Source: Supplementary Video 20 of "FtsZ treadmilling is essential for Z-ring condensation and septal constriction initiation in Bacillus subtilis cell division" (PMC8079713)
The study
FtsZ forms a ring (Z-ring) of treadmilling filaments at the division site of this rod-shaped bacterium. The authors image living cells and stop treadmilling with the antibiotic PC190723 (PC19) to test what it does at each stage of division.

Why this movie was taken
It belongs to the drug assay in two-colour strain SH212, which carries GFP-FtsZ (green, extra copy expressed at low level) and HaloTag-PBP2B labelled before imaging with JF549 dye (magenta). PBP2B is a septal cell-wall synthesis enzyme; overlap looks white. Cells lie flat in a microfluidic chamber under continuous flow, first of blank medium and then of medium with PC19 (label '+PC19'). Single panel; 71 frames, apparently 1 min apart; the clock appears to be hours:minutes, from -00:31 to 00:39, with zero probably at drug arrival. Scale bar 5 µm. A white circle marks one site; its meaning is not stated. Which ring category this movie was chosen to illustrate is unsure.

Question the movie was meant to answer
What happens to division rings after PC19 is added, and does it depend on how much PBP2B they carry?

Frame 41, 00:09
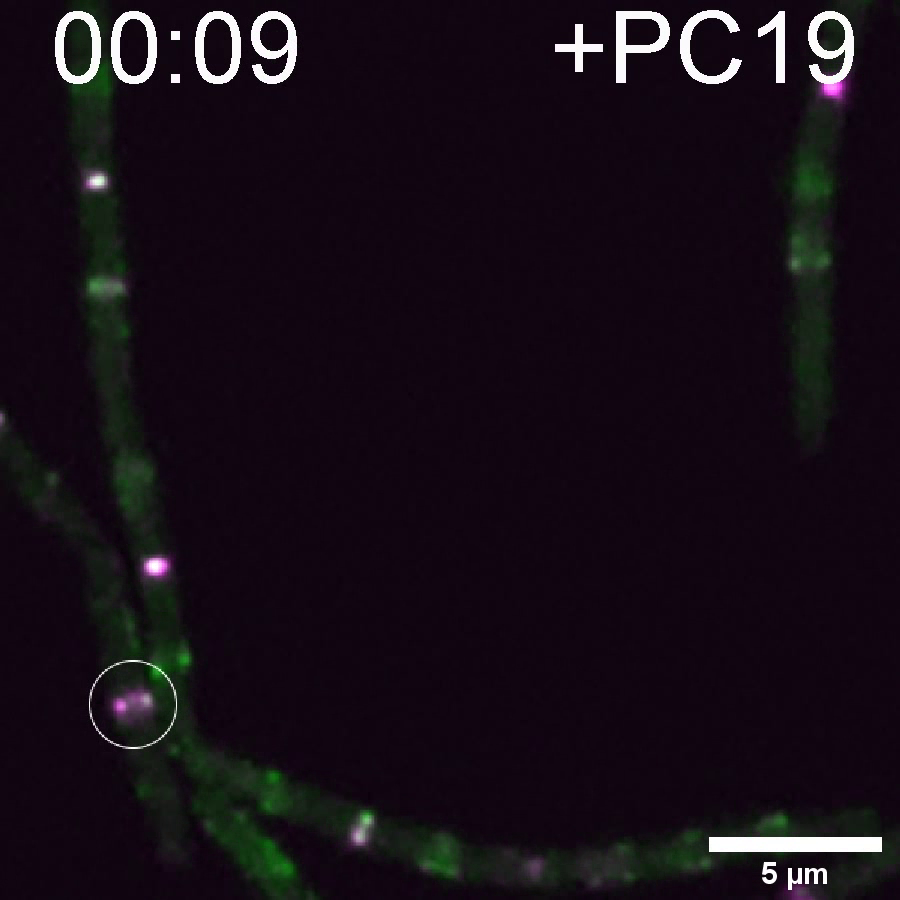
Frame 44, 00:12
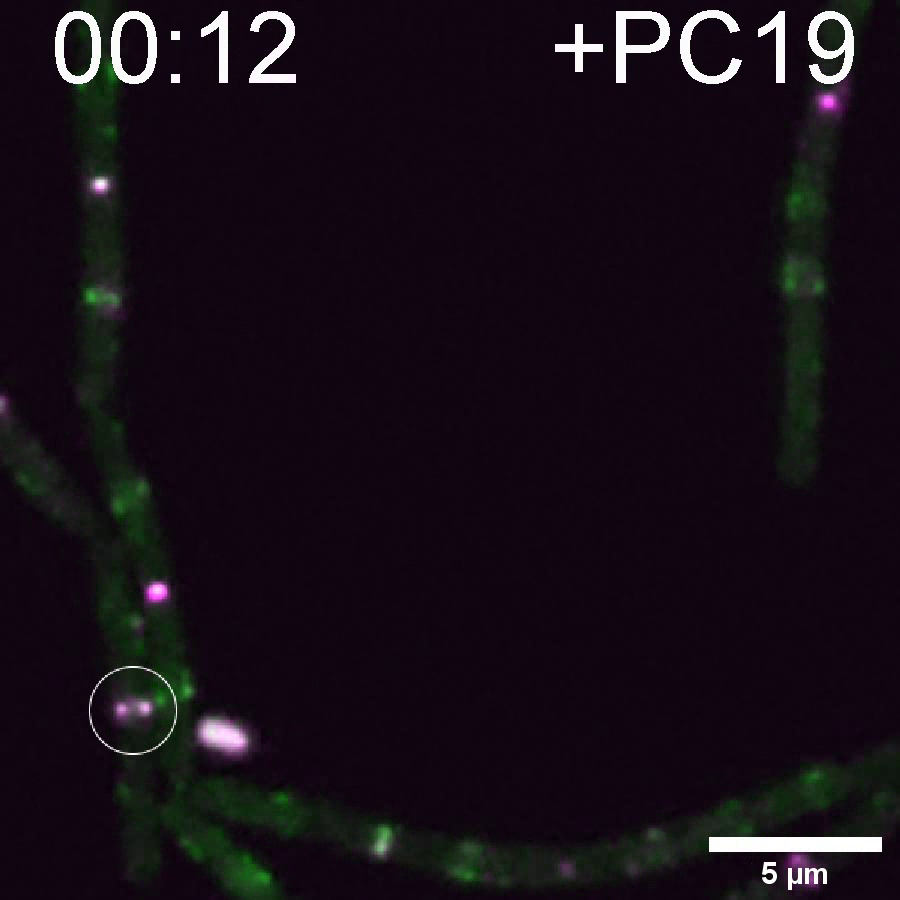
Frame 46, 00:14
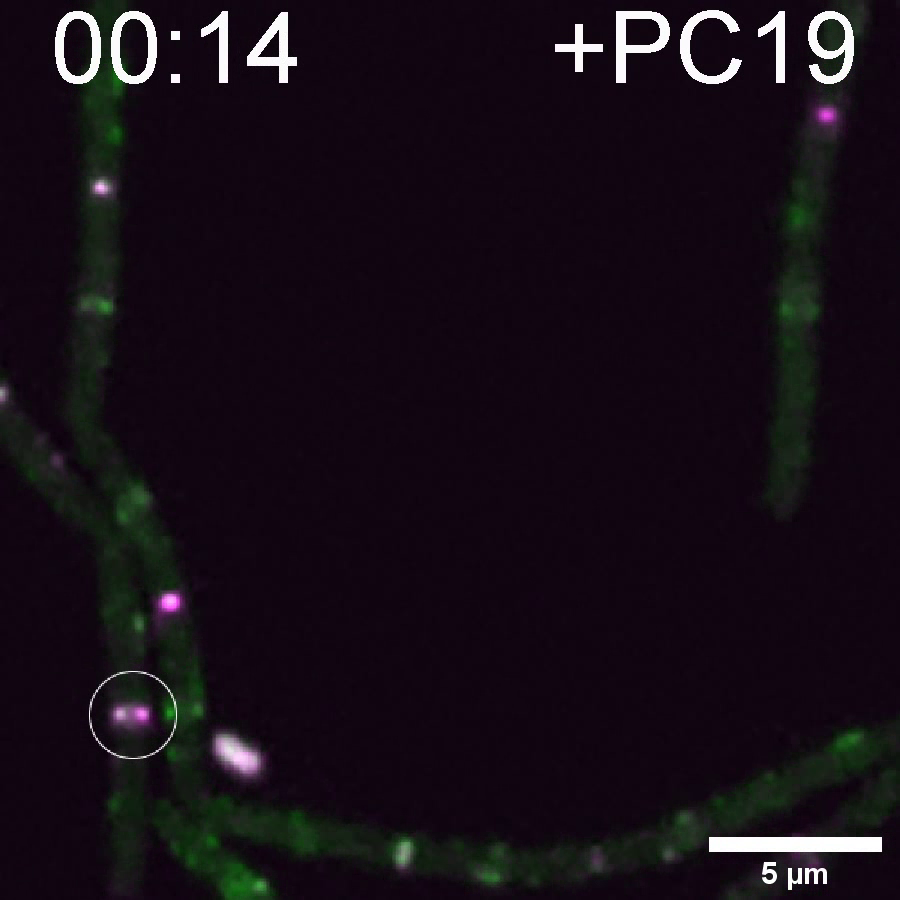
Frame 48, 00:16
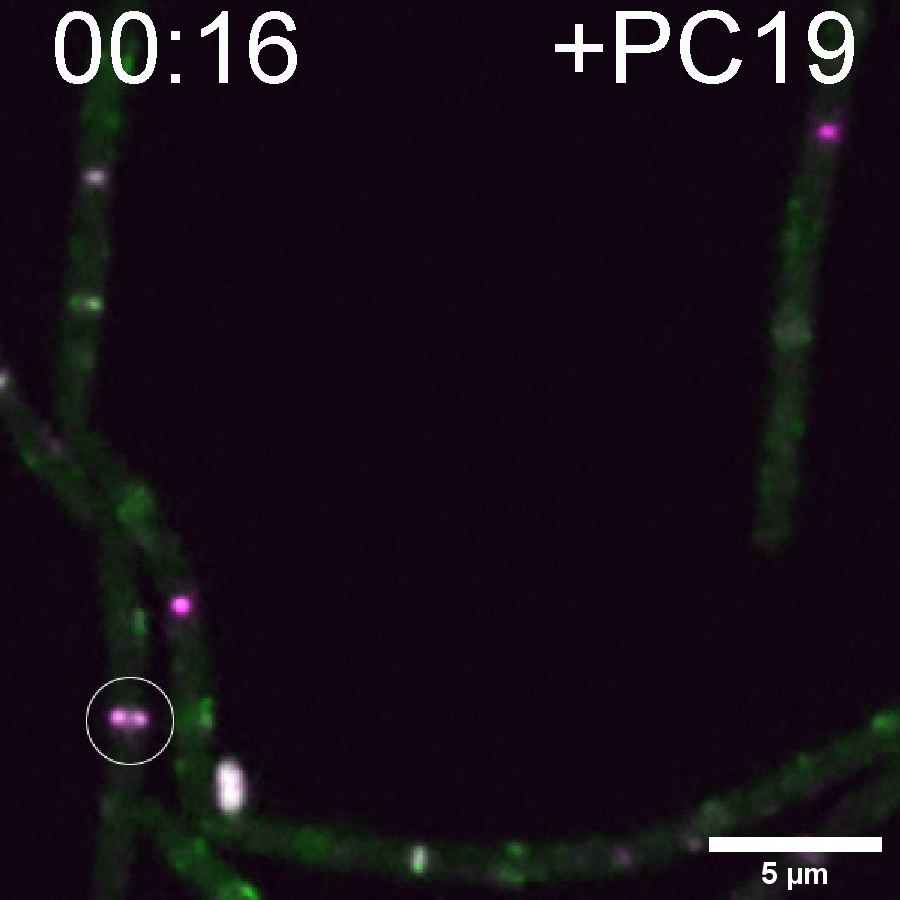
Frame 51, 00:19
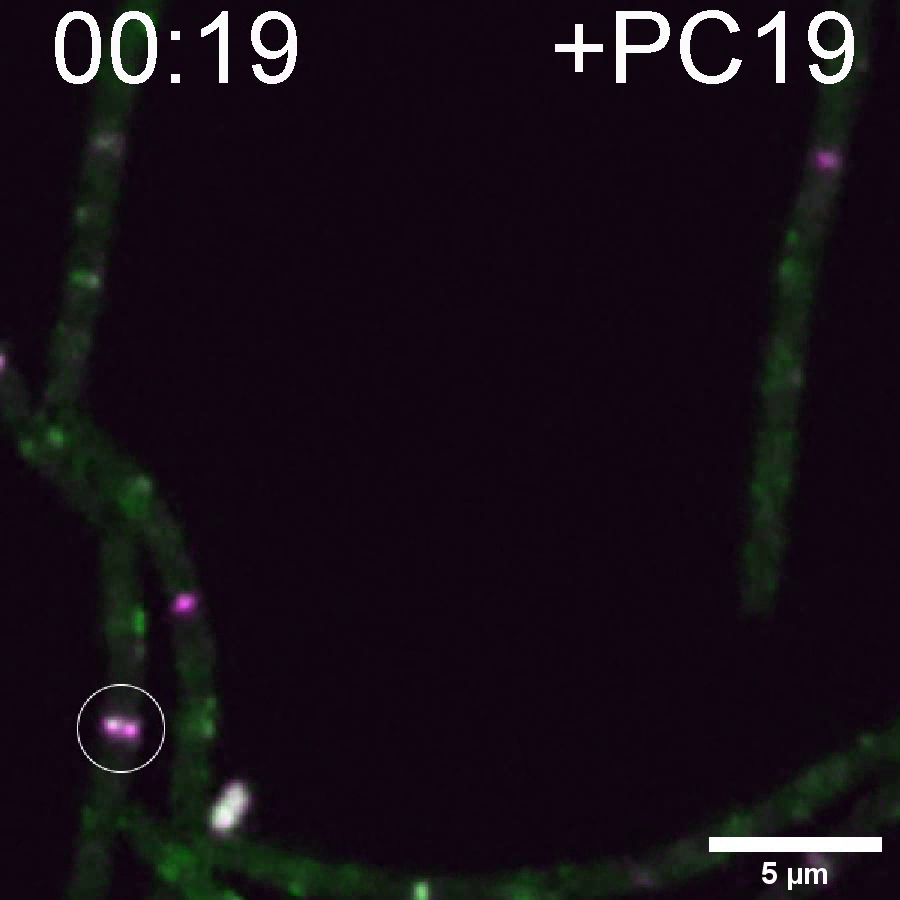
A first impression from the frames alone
A PBP2B-poor but already condensed ring survives PC19 and closes slowly, while a loose one dissolves. Seen: at drug arrival both sites had little PBP2B, but the young ring was a sharp FtsZ band and the separate cell's band was about twice as broad along the cell. The young ring narrows from full width to a spot by about 00:34, and the loose band broadens and dissolves by about 00:19. Inference: filament condensation, not PBP2B load alone, may be the step after which treadmilling is no longer needed. The young ring did have one PBP2B spot at 00:00, and unlabelled PBP2B may have been present, so PBP2B load is not excluded.

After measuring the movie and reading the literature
Ring with more synthase closes; poor one dissolves
After a drug froze the division scaffold, one young ring slowly closed and another fell apart, but the ring that closed already held about five times more of the cell-wall enzyme PBP2B, which is the kind of difference the paper itself links to fate.

Bacillus subtilis builds its division wall in two steps: FtsZ filaments gather into a tight ring, then wall enzymes such as PBP2B arrive. The first reader saw a tight ring close after PC19 stopped treadmilling while a loose one dissolved, both with little PBP2B, and suggested that tightness itself is the point of commitment.

First, what could not be tested: this field holds no tight ring that lacks PBP2B, so tightness and enzyme load go largely together, and no second two-colour field was available (Video 19 shows the same cells, correlation 0.998).

The fates are real. The young ring's FtsZ width across the cell falls from 1.0-1.1 um at drug arrival to 560 nm at 00:34 and 500 nm at 00:39. The separate band stays full width and fades by about 00:18. It is 1.4-1.5 times broader along the cell, not twice.

The key premise fails. At drug arrival the two carried equal FtsZ (31 vs 30 units) but PBP2B of 40 vs 8, and the young ring's had been rising for five minutes. The authors' circled high-PBP2B ring measured 67-69. The separate band is the very ring that Video 19's legend calls a low-PBP2B ring that does not constrict.

Across the field, 5 of 5 sites with PBP2B of 40 or more narrowed and 0 of 2 with 11 or less did; two of the five had already begun. Against this, the second loose band briefly reached 16-20 and still failed, and in the paper 22% of 205 low-PBP2B rings constrict.

Tightness alone is not enough. In the paper 71% of 56 tight, unconstricted FtsZ-GFP rings fail under PC19. In Videos 11 and 12, rings of about 407 and 419 nm had opposite fates. Here the circled ring looked loose at drug arrival (574-657 nm), was PBP2B-rich, tightened and closed; this is weak, because its FtsZ is dim and one earlier frame gave 403 nm.

The ordinary explanation is the paper's: treadmilling becomes dispensable about when PBP2B arrives. FtsZ depletion by ADEP gives the same rule (PMC7921118), and PBP2B keeps moving in PC190723 (PMC10994842). Whether PBP2B causes commitment or marks it is untested here.

What remains is narrow: the paper plots thickness and PBP2B against fate separately, and I saw no joint plot. This pair cannot supply one. Intensities are 8-bit display values from one field, so ratios are approximate.

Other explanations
1. Condensation alone is the commitment step (first reader). For: in this field 4 of 4 condensed sites (377-456 nm) narrowed and 2 of 2 PBP2B-poor loose sites did not; 0 of 66 nascent FtsZ-GFP rings constrict. Against: 71% of 56 mature rings fail; Video 11 vs 12, 1 of 2; PBP2B premise wrong; circled ring. About 0.04.
2. Condensation necessary but not sufficient, PBP2B arrival following. For: the paper's two-step model. Against: about 31% of 167 SH212 rings scored nascent constricted (the authors blame low signal-to-noise in discussing condensation), and partly condensed D213A rings constrict. Compatible with the best explanation and not separable here.
3. FtsZ amount. Against: equal at 00:00 in the pair; the circled ring closed with less FtsZ (23-24) than the failing band (30). For, weakly: paper's low-Z 44% vs high-Z 80% constricted (read from bars), a correlation it calls weak.
4. Imaging artefact (focus, bleaching, scaling). Against: diameter falls while FtsZ signal persists, and sites in the same frames differ. Dye loss can lower PBP2B everywhere. About 0.05.
5. The young ring had already begun constricting below resolution, or drug reached cells at slightly different times. Not excluded; 1023-1140 nm at 00:00-00:05 shows no measurable constriction. About 0.1.

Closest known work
Nearest: PMC8079713 (source, opened): same assay, same field, same two variables, each plotted against fate. Left as new: only a joint test of the two, which this pair cannot supply. PMC7921118 (opened): ADEP depletion of FtsZ in B. subtilis; early rings disintegrate, rings with PBP2b finish; same rule, different drug, no axial-width test in the passages read. PMC10994842 (opened): PBP2B still moves processively, more slowly, under PC190723; supports closure without treadmilling. PMC10994846 (opened): S. aureus constriction continues under PC190723 once started; different organism. PMC8085161 (Squyres 2021, Z-ring condensation essential in B. subtilis): could not be opened; known here only from its title in reference lists.

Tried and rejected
Free-angle fit choosing the highest amplitude picked the wrong axis and gave 800-1300 nm for sharp rings; discarded. Replaced by a fit held within 24 degrees of the cell axis, minimum width, which recovers sharp rings at about 380-420 nm; for Videos 11 and 12 the angle was left free, so those two thicknesses are lower bounds. The whole-band fit of a check is inflated by tilt (young 450-600, separate 670-914 nm) and was used only for trends. Looked for a condensed PBP2B-poor survivor in the field: the right-hand-chain ring held PBP2B 48-54, so it is not one. Video 19 rejected as a replicate: same field. 'Stayed open' for Video 11 and 'closed' for Video 12 are by eye and legend, not by measured diameter. One circled-ring length at 00:33 (1555 nm, 6 pieces) is a segmentation failure with the white circle included. One circled-ring width at 00:02 (1255 nm) is a failed fit. Folders present before any movie was opened were not used, apart from other14 after it was opened.

